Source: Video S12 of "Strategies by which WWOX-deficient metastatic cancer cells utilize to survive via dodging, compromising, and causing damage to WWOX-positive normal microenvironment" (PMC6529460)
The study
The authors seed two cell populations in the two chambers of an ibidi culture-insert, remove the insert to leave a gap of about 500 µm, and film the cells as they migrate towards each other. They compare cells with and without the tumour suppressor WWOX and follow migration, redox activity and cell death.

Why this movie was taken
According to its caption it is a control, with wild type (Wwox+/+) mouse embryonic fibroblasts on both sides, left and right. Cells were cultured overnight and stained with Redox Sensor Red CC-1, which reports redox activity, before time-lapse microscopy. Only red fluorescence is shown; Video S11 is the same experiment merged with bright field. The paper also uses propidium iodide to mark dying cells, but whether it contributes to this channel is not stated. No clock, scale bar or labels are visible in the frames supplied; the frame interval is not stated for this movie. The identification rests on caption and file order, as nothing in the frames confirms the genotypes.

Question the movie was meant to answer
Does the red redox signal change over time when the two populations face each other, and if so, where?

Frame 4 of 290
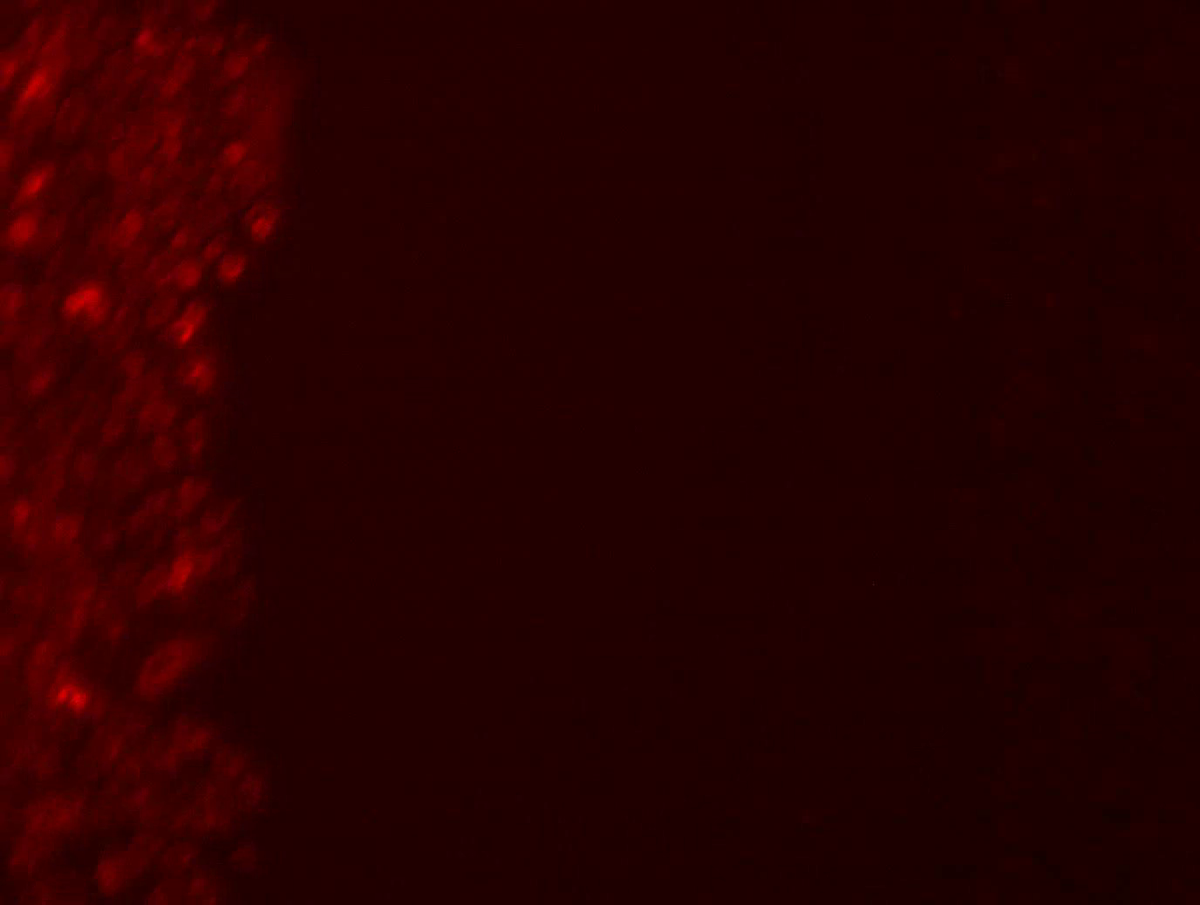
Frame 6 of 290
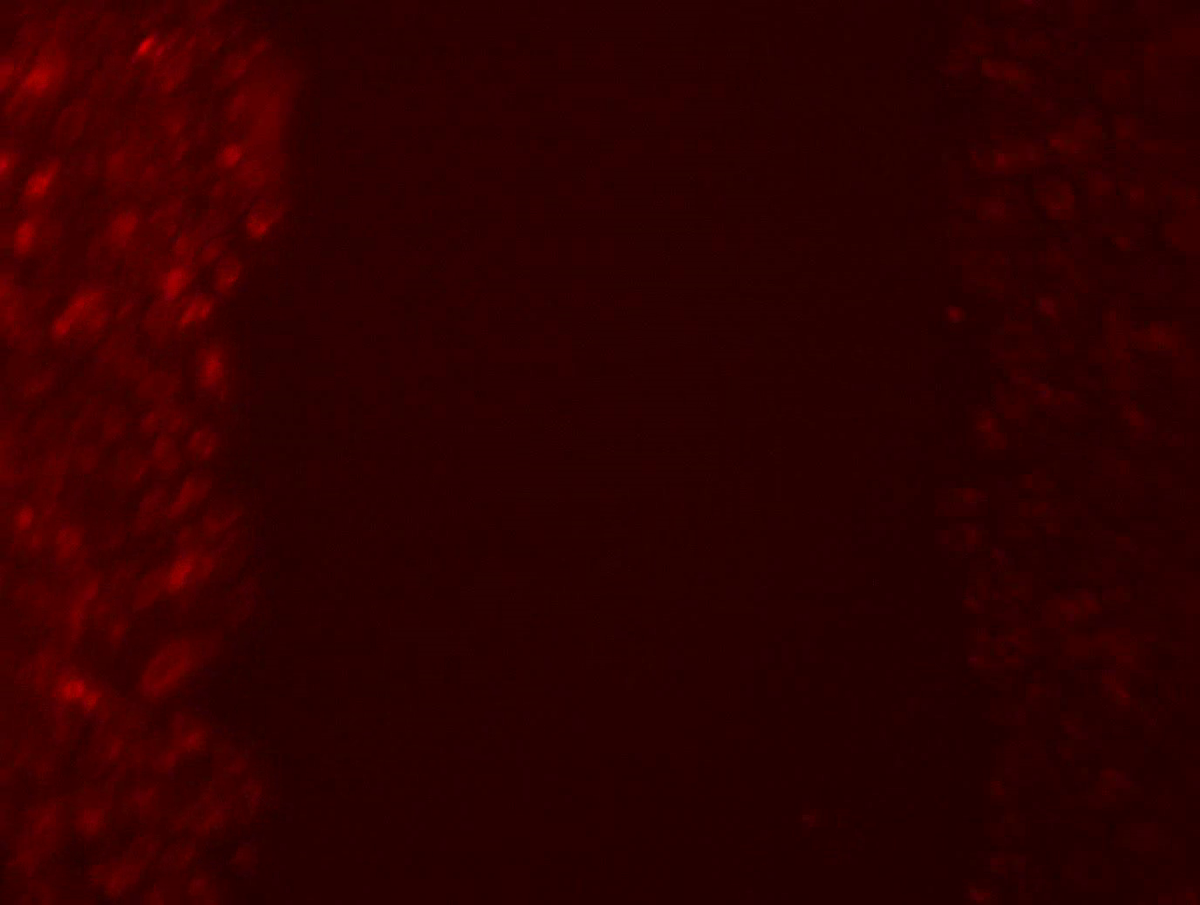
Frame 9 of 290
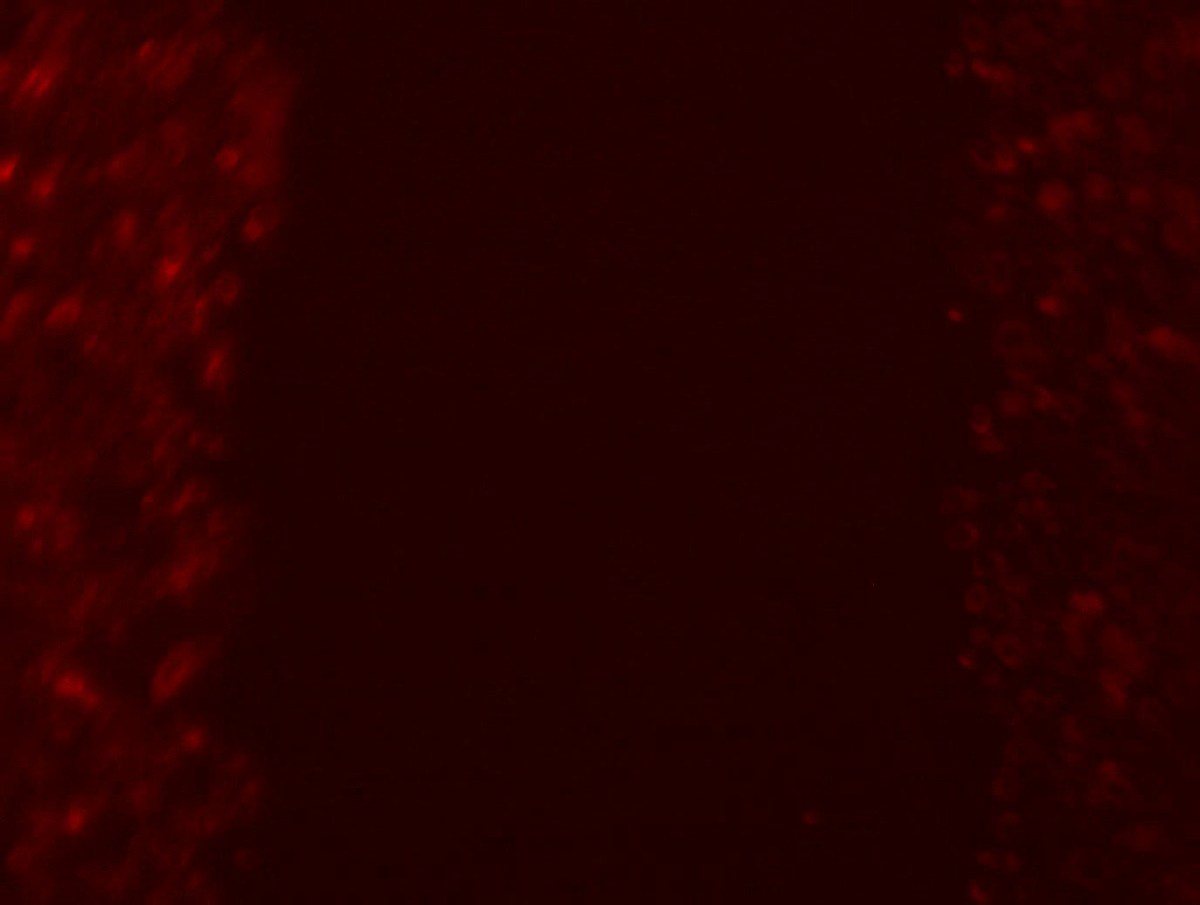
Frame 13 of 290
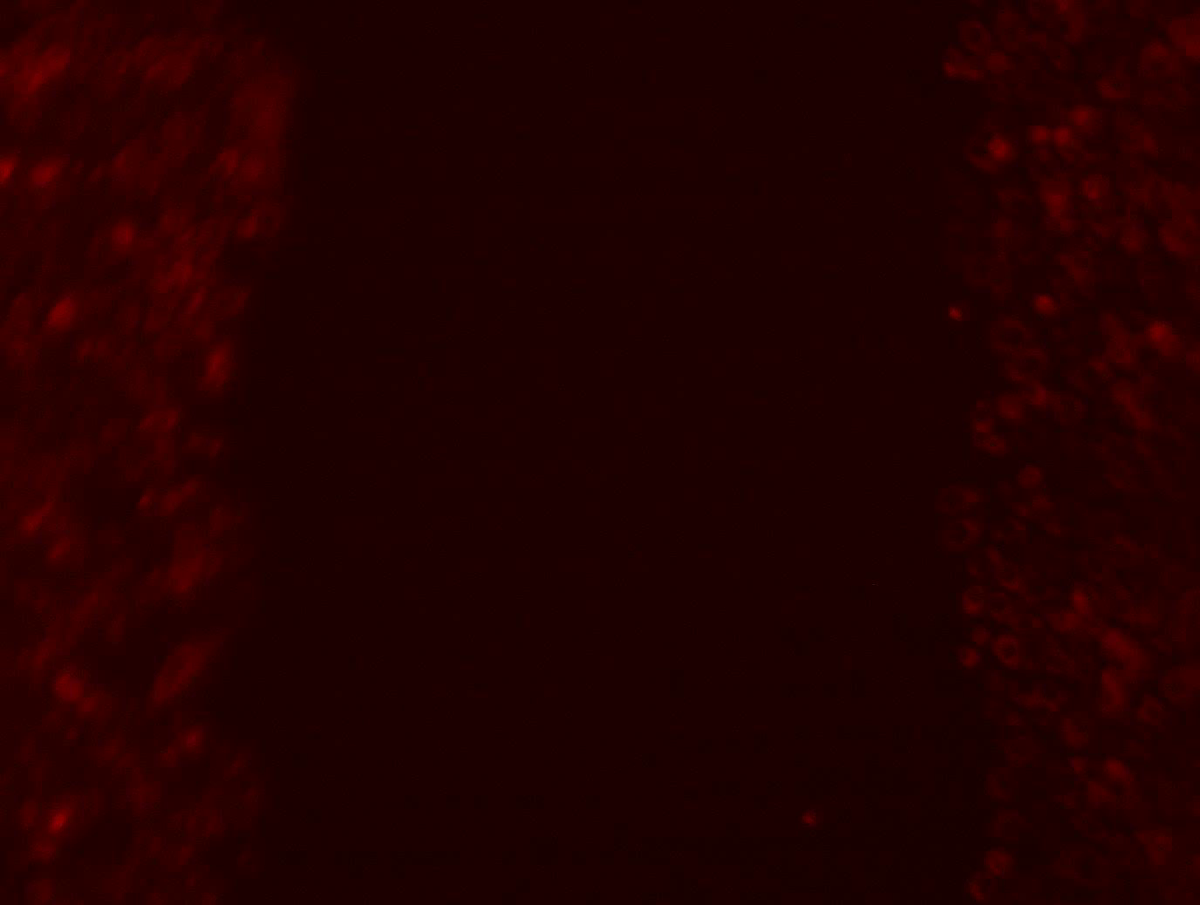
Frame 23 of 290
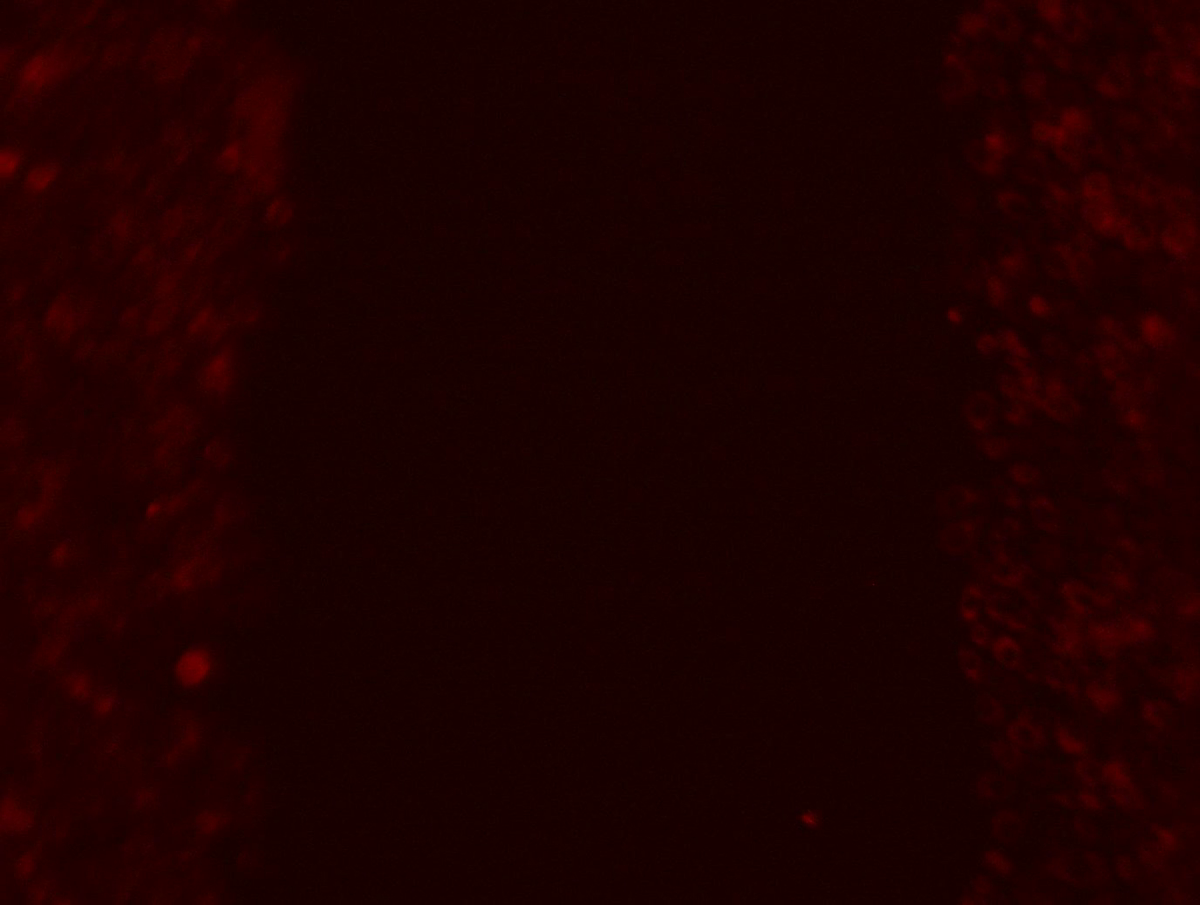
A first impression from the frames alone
One population appears to be stained by dye released from the other across the gap. The facing sheet is undetectable at frame 1. A haze arises beside the loaded sheet and fills the gap by frame 4, and the facing cells then light up together at all depths (frames 6-13) as the loaded sheet dims and the haze clears. This order fits transfer through the medium. If so, any two-population assay with this dye couples the two sides, and an apparent redox response across a gap could be dye exchange. A source in the medium or changed display scaling is not excluded.

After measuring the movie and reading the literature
Redox dye may cross the cell-free gap
In one control experiment with the same cells on both sides, one side starts stained and the other dark, and the dark side gains stain while a passing red haze fills the liquid between them, so its rise in 'redox signal' is probably dye uptake from the medium, though the source of that dye is untested.

What cannot be tested here comes first: no movie has one chamber stained and the medium exchanged, and none measures dye in the medium, so cause is inferred. The complete pattern is seen in one of two experiments.

The movie is a control with wild type fibroblasts on both sides of a gap. It does not start symmetric. At frames 1-2 all 68 left tiles carry red cell texture and none of 68 on the right do, although bright field shows the right cells there and in focus. A red haze fills the cell-free gap, peaks at frame 6 and is gone by about frame 21. During it the right tiles light up: 16/68 at frame 4, 61/68 at frame 6, 68/68 at frame 13. They stay lit after the haze clears, while the left sheet dims until both are nearly equal.

Uptake of dye from the medium explains the order, the haze in cell-free liquid and the even rise at all depths. A changed display scale cannot make one sheet rise and the other fall. But the time course alone is not proof: a haze-driven model fits the right sheet well (R2 0.985), and so do smooth curves that ignore the haze (up to 0.992). A redox rise that happened to coincide is unlikely, not excluded.

The origin of the haze is about even. At frame 4 it is graded away from the left sheet in two separate encodings. Against a left-cell source, the left cells in view lose too little signal to supply it, frames 2-3 are largely copied pixels, and the knockout experiment has a similar haze that is not graded from its stained side. Residual stain in the medium is a serious rival. The group's 2021 paper did add the dye to the left chamber and read 'incorporation' on the other side, in other experiments.

The source paper plots the event: in Fig. 6b the right control curve starts near zero and rises as the left falls, while the text reports no increase in this control. Supplementary Figs S8 and S9 are bright field only. The knockout paper claim is not overturned: wild type cells facing knockouts keep gaining signal in a way the haze does not predict.

Contact-free dye transfer is reported for MitoTracker; a report for this dye was not found. This is a candidate new case of a known kind and a caution about one assay.

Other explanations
1) Residual or carried-over stain in the medium, or reduced probe oxidising there, not from the left cells (about 0.3; also uptake from medium). For: even haze of similar timing in S10, budget failure. Against: left-graded f4 haze and one-sided start in S11/S12. 2) Redox rise in already loaded right cells, coincident with the haze (about 0.15). For: no-haze time curves fit equally well. Against: 0/68 tiles above gap at f1-2; does not explain haze in cell-free liquid. 3) Display scaling, offset or lamp (about 0.03). Against: left texture falls as right rises; right keeps its gain after haze returns to baseline. 4) Focus: exaggerates left texture loss, cannot hide right cells sharp in bright field, though red-channel focus at f1 cannot be checked. 5) Bleaching of the left: may contribute; right loses little over f20-50. 6) Propidium iodide: stain is cell-wide with dark centres in many spread cells; low.

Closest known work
Nearest opened: PMC13030966: MitoTracker passes from washed astrocytes and from conditioned medium to neurons without contact, independently of mitochondria. Same: contact-free dye transfer read as biology. Differs: dye, cells, question. PMC8211909 (opened), same group: same assay and dye, CC1 added to left chamber, other side read by 'CC1 incorporation'; treated as induced redox activity, time-zero signal called 'non-specific uptake'; no dye exchange discussed in passages read. PMC10917768 (opened): rosamine MitoTracker Red moves to recipients independently of mitochondria but needed cell contact, unlike here. PMC12213397 and PMC10353338: abstracts only. Left as new: a visible candidate case for RedoxSensor Red CC-1 in a gap assay, in one experiment; searches found no report of transfer of this dye.

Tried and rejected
Haze-driven fit as proof of uptake: withdrawn, because no-haze curves do as well. Zero-shift optimum: kept only as consistent timing. Haze as cause of S10's right-sheet rise: fails (R2 0.83, 0.67, 0.38 for f2-26, f2-41, f2-60 against 0.98-0.99; r -0.05). Left cells in view as sole source: fails budget. Diffusion front over f2-4: unusable, copied blocks and unstated interval (others 10 min; Fig. 6b axis over 290 frames suggests about 14 min). Near-to-far order within right sheet: no clear lag. First tile threshold (10) was too strict, giving only 10/68 right tiles at f13; repeated with a threshold set from gap tiles.

